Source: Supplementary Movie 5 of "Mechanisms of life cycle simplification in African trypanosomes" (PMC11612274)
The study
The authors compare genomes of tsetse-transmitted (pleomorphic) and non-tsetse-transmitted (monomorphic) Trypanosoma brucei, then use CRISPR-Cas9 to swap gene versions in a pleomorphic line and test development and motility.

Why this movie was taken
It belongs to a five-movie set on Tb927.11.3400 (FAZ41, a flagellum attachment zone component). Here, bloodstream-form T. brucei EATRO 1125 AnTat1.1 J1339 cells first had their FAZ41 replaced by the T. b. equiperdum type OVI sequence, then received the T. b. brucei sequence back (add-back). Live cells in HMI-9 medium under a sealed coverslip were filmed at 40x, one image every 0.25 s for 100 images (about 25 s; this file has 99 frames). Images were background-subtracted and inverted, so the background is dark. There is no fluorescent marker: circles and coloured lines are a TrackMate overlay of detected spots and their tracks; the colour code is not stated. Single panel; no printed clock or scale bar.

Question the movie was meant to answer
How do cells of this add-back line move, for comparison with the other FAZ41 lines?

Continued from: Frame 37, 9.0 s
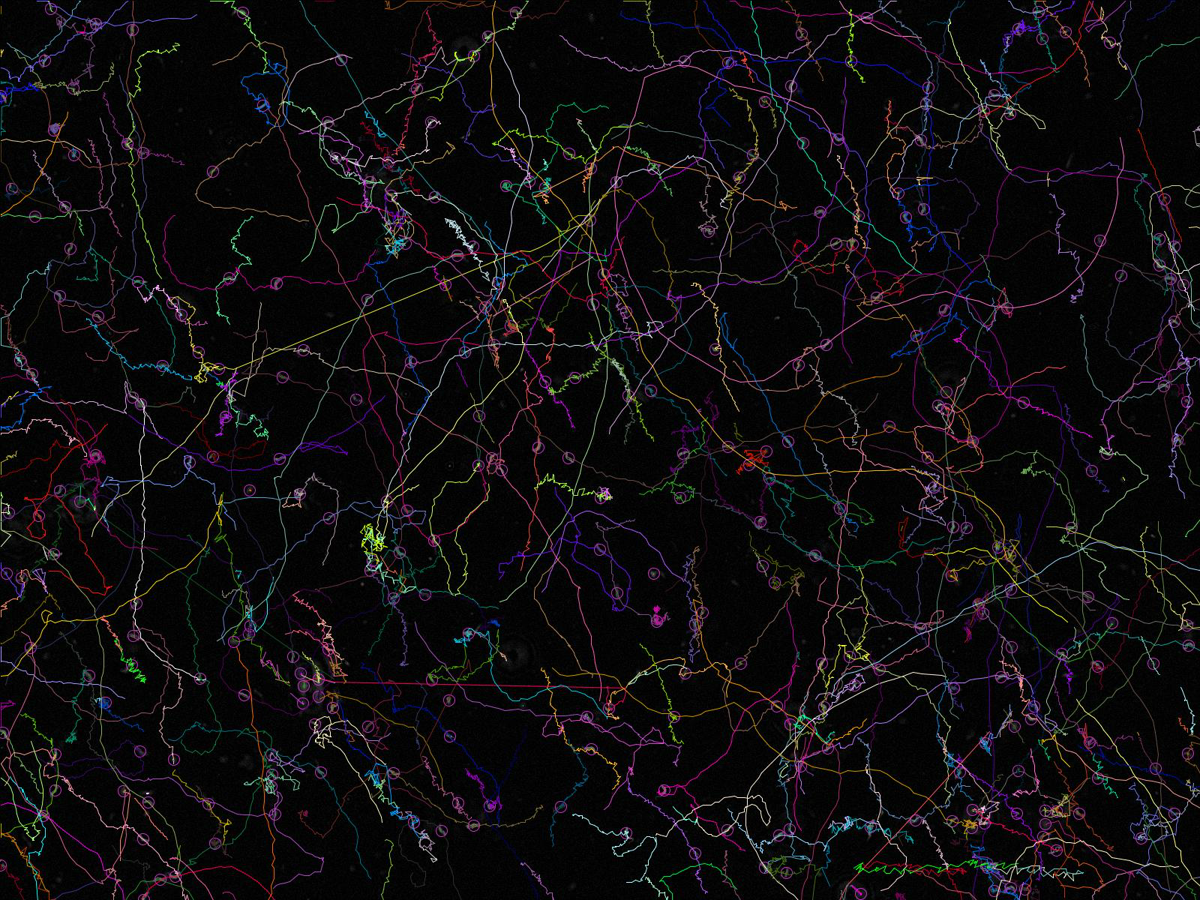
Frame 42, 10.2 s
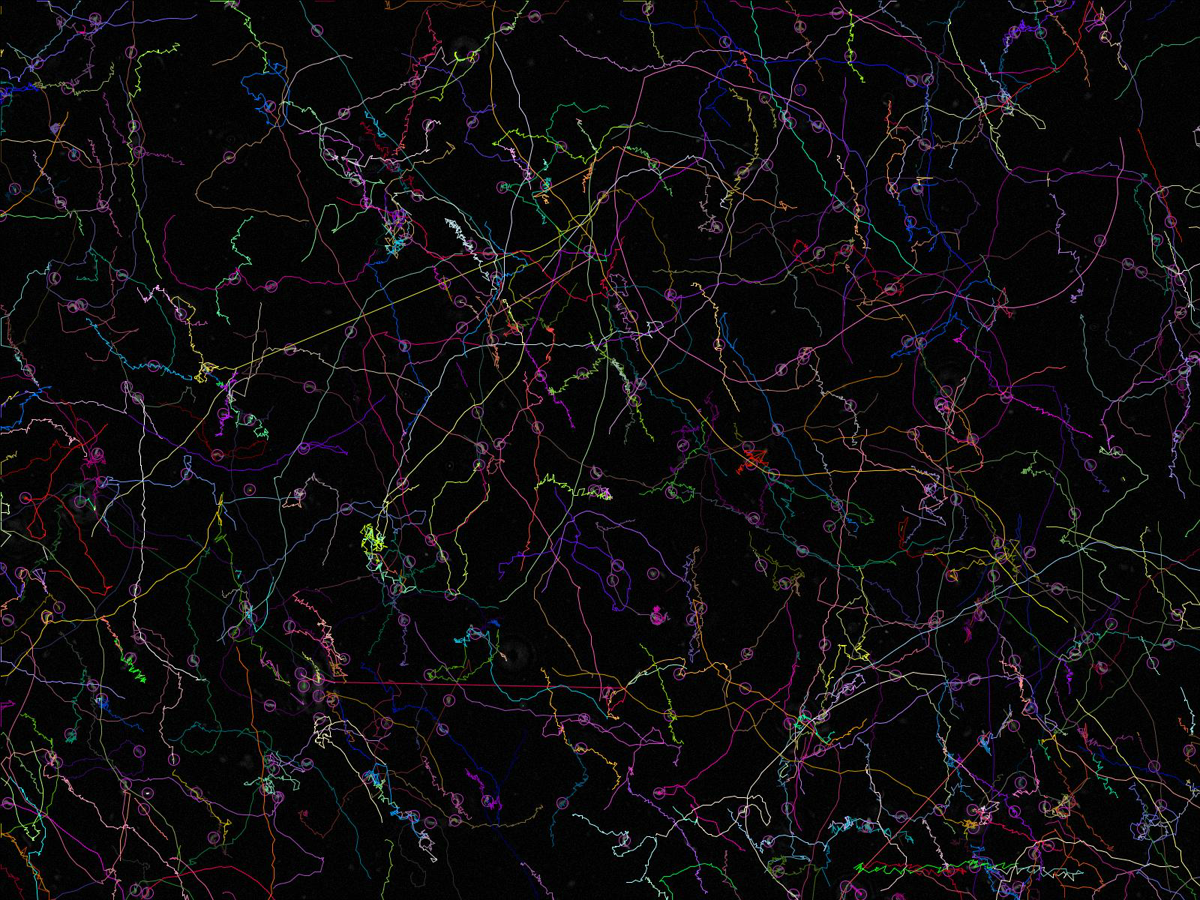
The parasites remain in the same mixed state, and the upper-left cell that had just rounded a bend now holds its new heading. It moves further from the bend by one to two marker-circle widths, with no sign of backing up. This persistence fits a turn between two runs of forward swimming better than the start of tumbling: tip-to-base waves probably never stopped, while an asymmetric beat or the glass curved the path. The turn's mechanism is still unresolved.

Another cell near the upper-left edge of the field advances about three widths in the same time, while one in the right half gains two to three, so unequal propulsion persists. The isolated left-centre object and the faint compact body just below the middle stay fixed after 10 s despite the slow drift of the medium, which favours lasting attachment to the glass. The wriggling cell beside the latter also gains no ground, so it is probably held while its flagellum beats. Neither state identifies FAZ41 as the cause.

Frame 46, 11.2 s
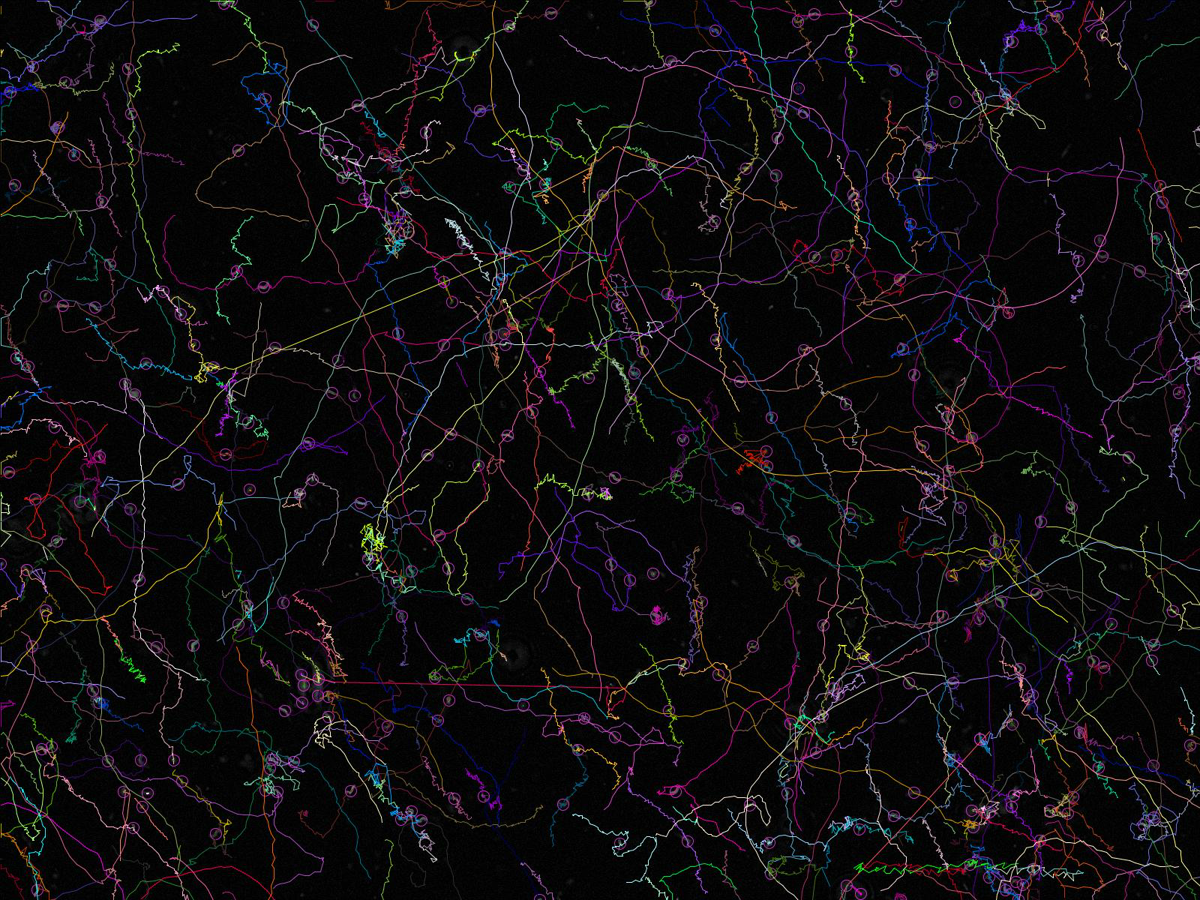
The parasites remain in the same mixed state, with neighbouring swimmers still choosing their own headings. In the lower right, two cells on smooth paths swim toward each other, each gaining about two marker-circle widths and roughly halving the gap between them. Opposed travel so close together cannot come from flow of the medium, so each is driven by its own probably sustained tip-to-base waves.

Near the left edge, a swimmer that has reached the end of its run stalls for about half a second and then sets off more than a right angle away from its arrival. This is a second kind of turn: unlike the upper-left cell, which curved without stopping and slowly keeps its new heading, this one stops first. A few reverse beats before forward beating resumes would do this (PMC3499580), but its flagellum is unresolved.

Right of the middle, a cell within a dense, knotted path moves in fits, netting just over one width, as in tumbling. The isolated left-centre object and the faint body below the middle have not moved. Nothing here ties these differences to FAZ41.

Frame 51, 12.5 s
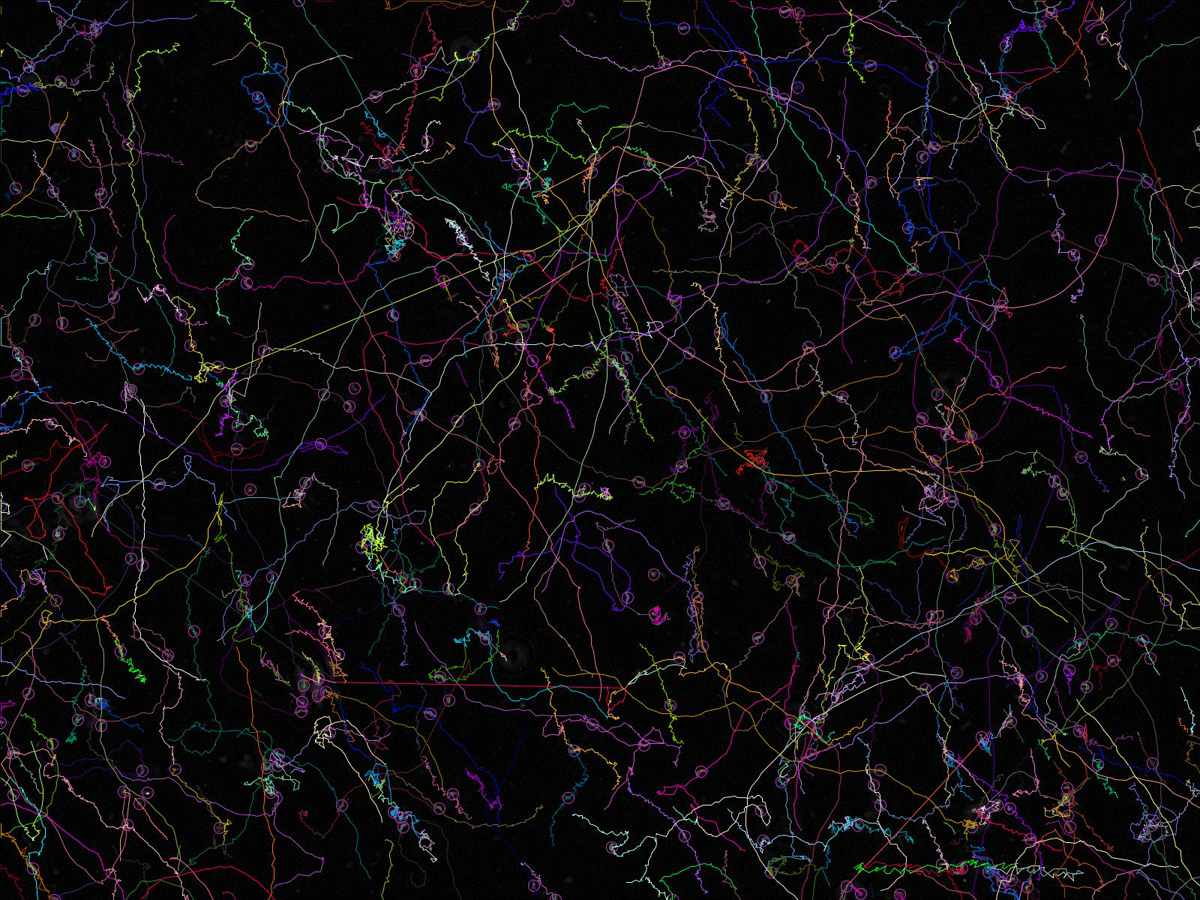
The parasites remain in the same mixed state, and two swimmers right of the middle again show that steadiness and speed can be separate properties. One, on a smooth path, gains about one and a half to two marker-circle widths in small, same-direction steps; another, farther right, gains nearly three without backing up. Both fit sustained tip-to-base waves, with different beat frequency, thrust per wave or drag probably setting the pace.

Close to the slower swimmer, a cell on a compact, jagged track holds still, shifts by about one width, moves partly back and then hardly advances. Bursts of beating while partly held, or brief changes of beat direction, would both do this; body bending alone could add to the shift, so it does not establish reversal.

The upper-left cell still follows its post-bend heading, gaining about one width, of which the slow drift of the medium supplies part. The isolated left-centre object and the faint body below the middle remain fixed, and the cell wriggling beside that body still goes nowhere. FAZ41's contribution stays untested here.

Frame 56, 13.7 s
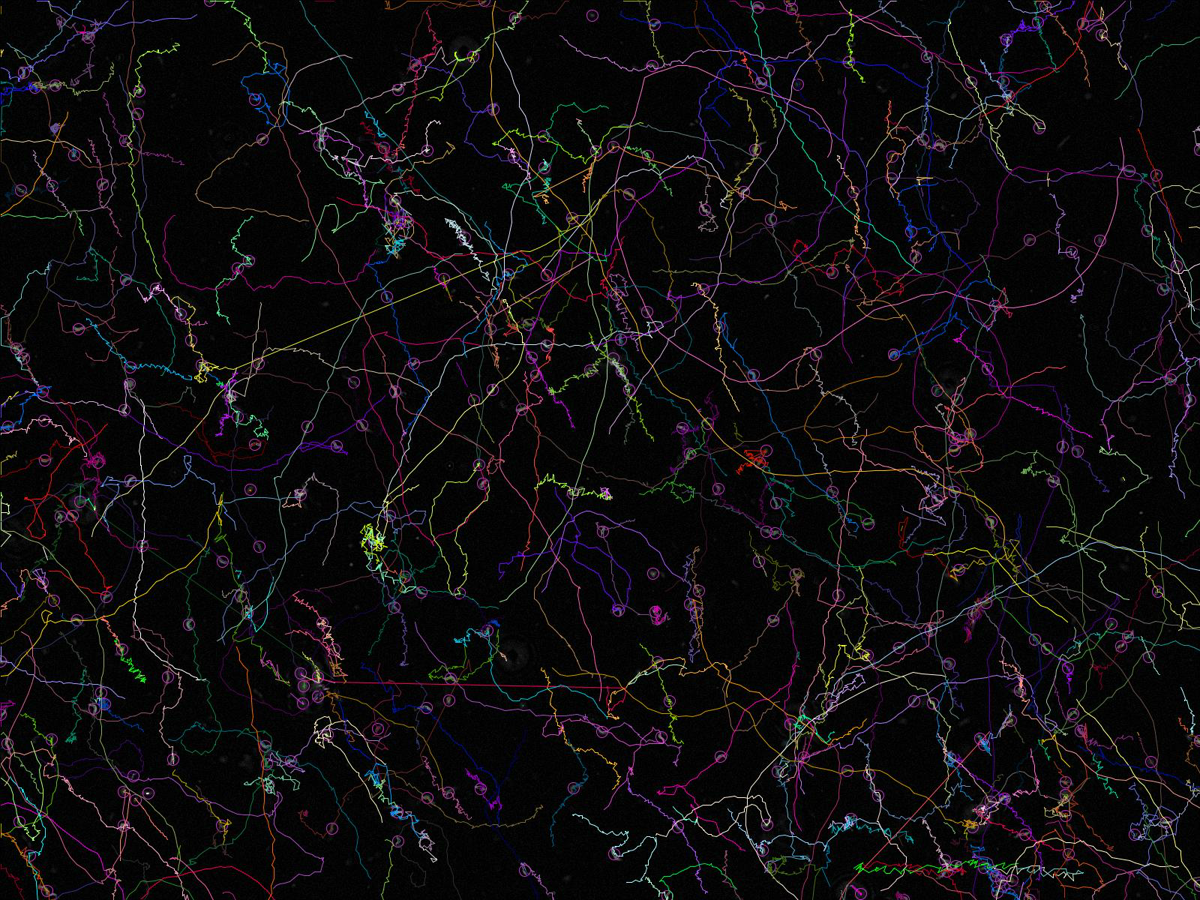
The parasites remain in the same mixed state, and the steady swimmers keep converting their beat into travel. Left of the middle, one cell advances about three marker-circle widths along its curved path. Another swimmer farther left gains about two in small, even steps, and a slower cell gains just over one, also without backing up. All three fit sustained tip-to-base waves at different effective thrust. The upper-left cell still holds its post-bend heading and adds about one width, so its turn was followed by several seconds of persistent swimming.

Toward the lower left, four detections sit at unchanging points on a blurred, ringed body. The body itself has kept its form and brightness since early in the recording while cells swim across it, so it is probably debris or a stuck clump lying out of focus, repeatedly detected, rather than a dividing cell.

The isolated left-centre object, the faint body below the middle and two compact bodies near the lower-left edge also remain fixed. Their lack of travel is probably attachment to the glass, and none of it bears on FAZ41.

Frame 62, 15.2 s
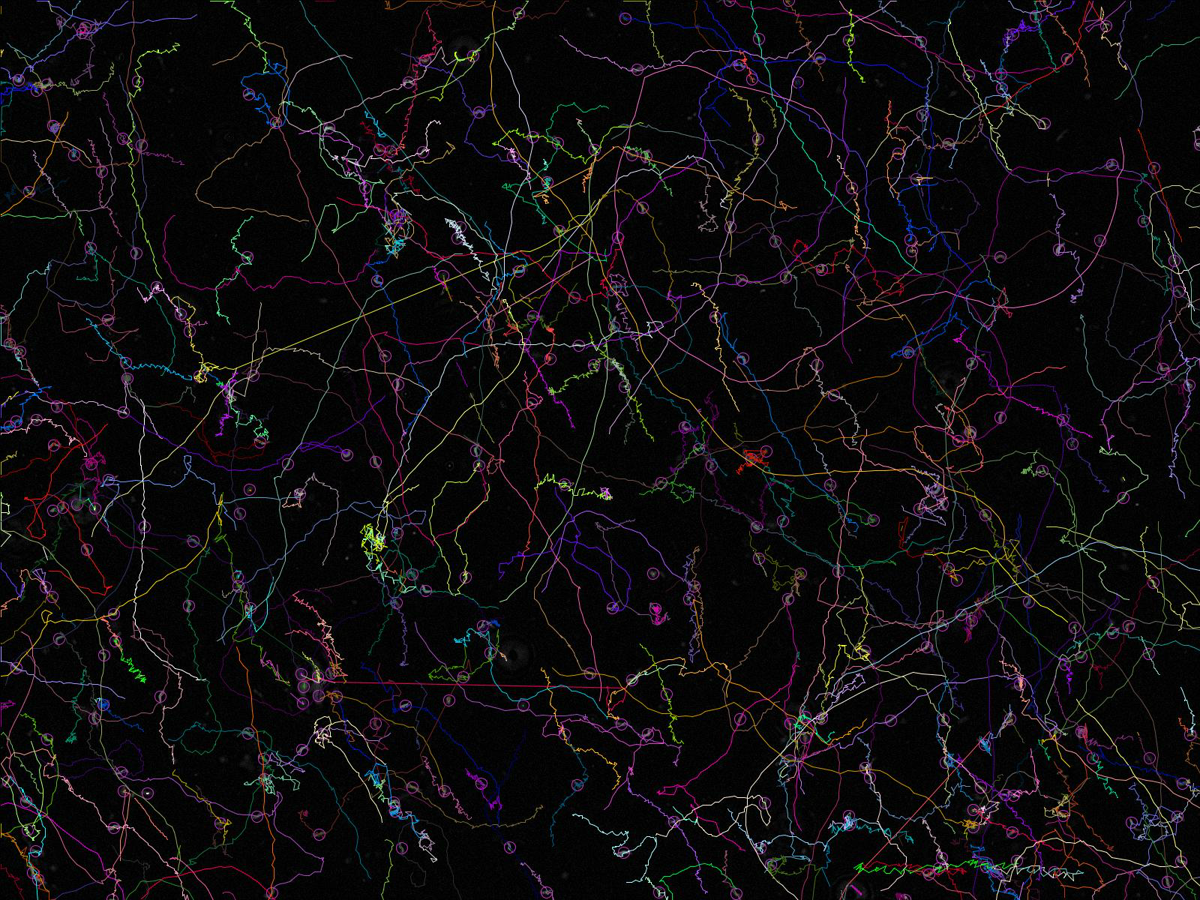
The parasites remain in the same mixed state, but one persistent swimmer left of the middle now stops. After an outward run lasting more than ten seconds it gains about one more marker-circle width, then holds its place for about half a second. Flagellar waves that stall or oppose one another would halt it, as would contact with the glass. The upper-left cell that turned earlier, by contrast, adds nearly two widths on its post-bend heading, slightly more than before. Holding one direction while its advance varies suggests that tip-to-base waves persist as their rate or the thrust gained per wave changes; swimming at a different angle to the focal plane could look the same. In the lower right, one cell gains about three widths along a smooth path while another above it gains about two.

Right of the middle, a cell on a compact, knotted path ends almost where it began. With so many turns already packed into its track, it is probably tumbling or beating while partly held, rather than merely swimming slowly.

The isolated left-centre object and the other compact fixed bodies remain unmoved. FAZ41's part remains untested here.

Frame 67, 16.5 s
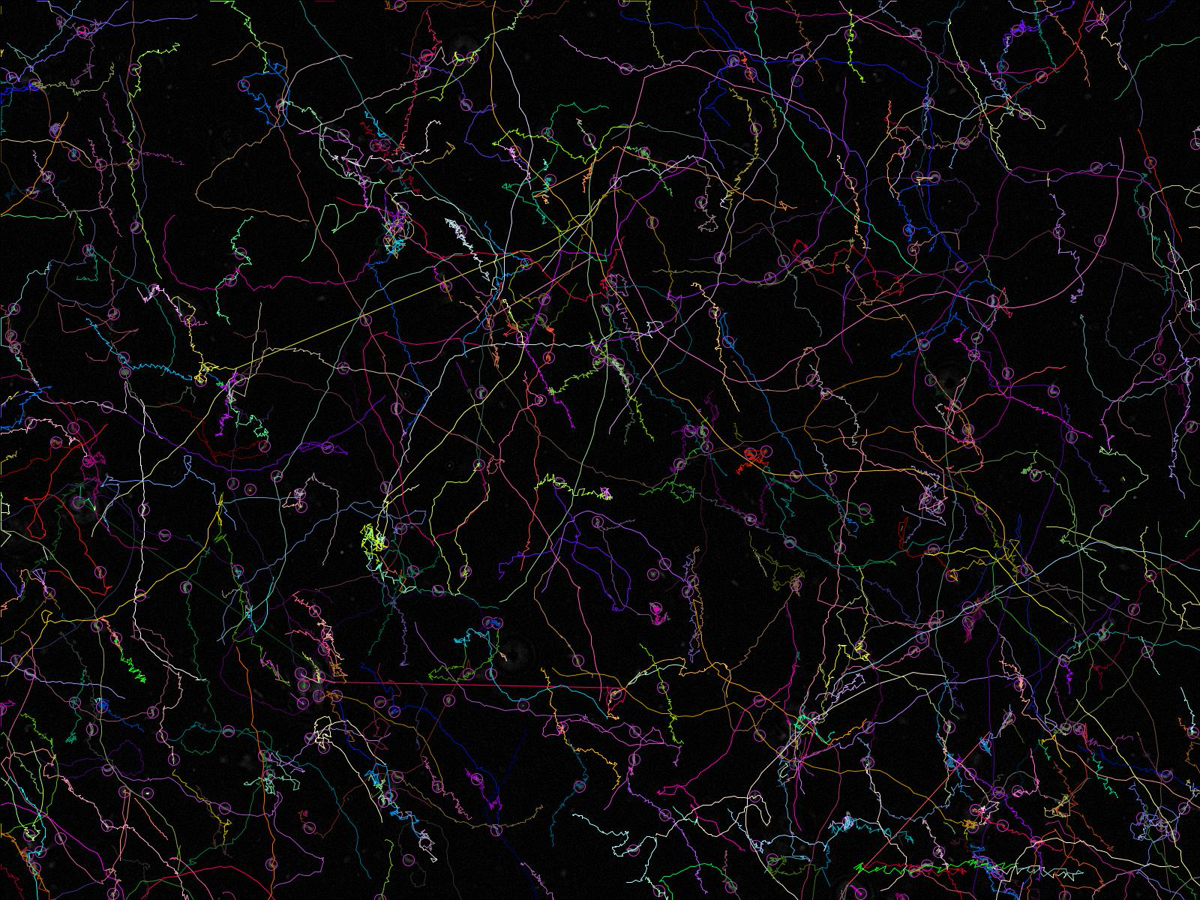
The parasites remain in the same mixed state, but the swimmer left of the middle that had just stopped now reverses its course. It lingers briefly at the far end of its outward run, then moves back nearly along the path it came by, gaining one to two marker-circle widths with increasing speed. The reversal of travel is clear; its cause is not. A switch from tip-to-base to base-to-tip waves would let it back up, whereas a pause followed by a sharp body turn would let it leave tip first. The flagellum is unresolved, so reversal of the beat remains a candidate.

The isolated left-centre object stays fixed while a neighbour swims past within about two widths. With no displacement by the swimmer or by the slow drift of the medium, it is almost certainly held on the glass. The faint body below the middle also remains in place, and its wriggling neighbour still does not travel. None of this isolates a FAZ41 effect.

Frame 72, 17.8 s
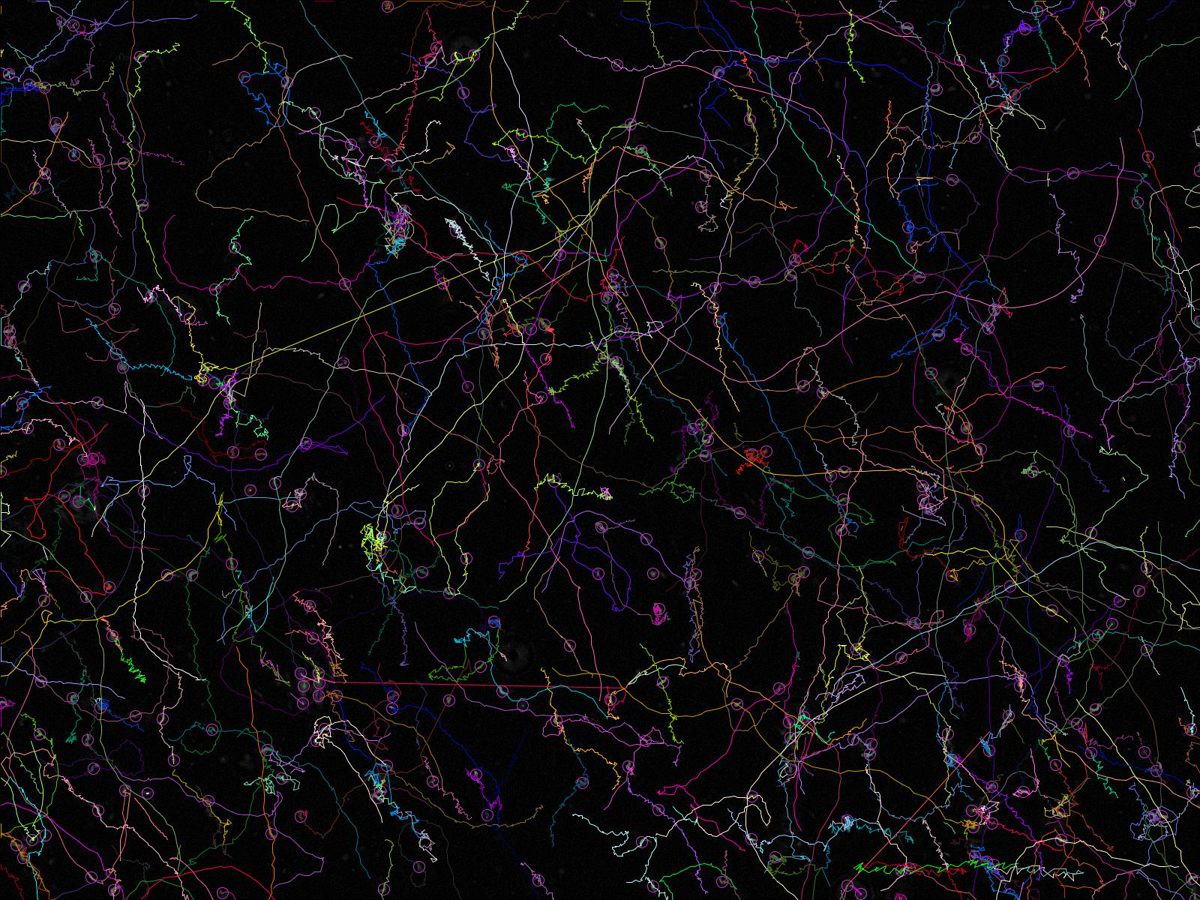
The parasites remain in the same mixed state, and the cell left of the middle that reversed its course keeps going back, gaining nearly two marker-circle widths within about one width of its outward path. In other work, bloodstream forms sustained backward swimming only under confinement or in viscous medium, while in open medium a few reverse beats reoriented the cell before forward beating resumed (PMC3499580). A return this persistent therefore favours tip-first swimming after a stop and pivot, although the thin film under a coverslip could itself confine the cell.

Just below the middle, a swimmer leaves the close vicinity of the faint fixed body and gains about two and a half widths along a smooth arc, while that body does not visibly shift, as expected if it is held on the glass. A slower cell ahead of the swimmer barely advances, so the gap between them shrinks.

The isolated left-centre object stays put after almost 18 s. Any FAZ41 contribution still needs comparison with the other lines.

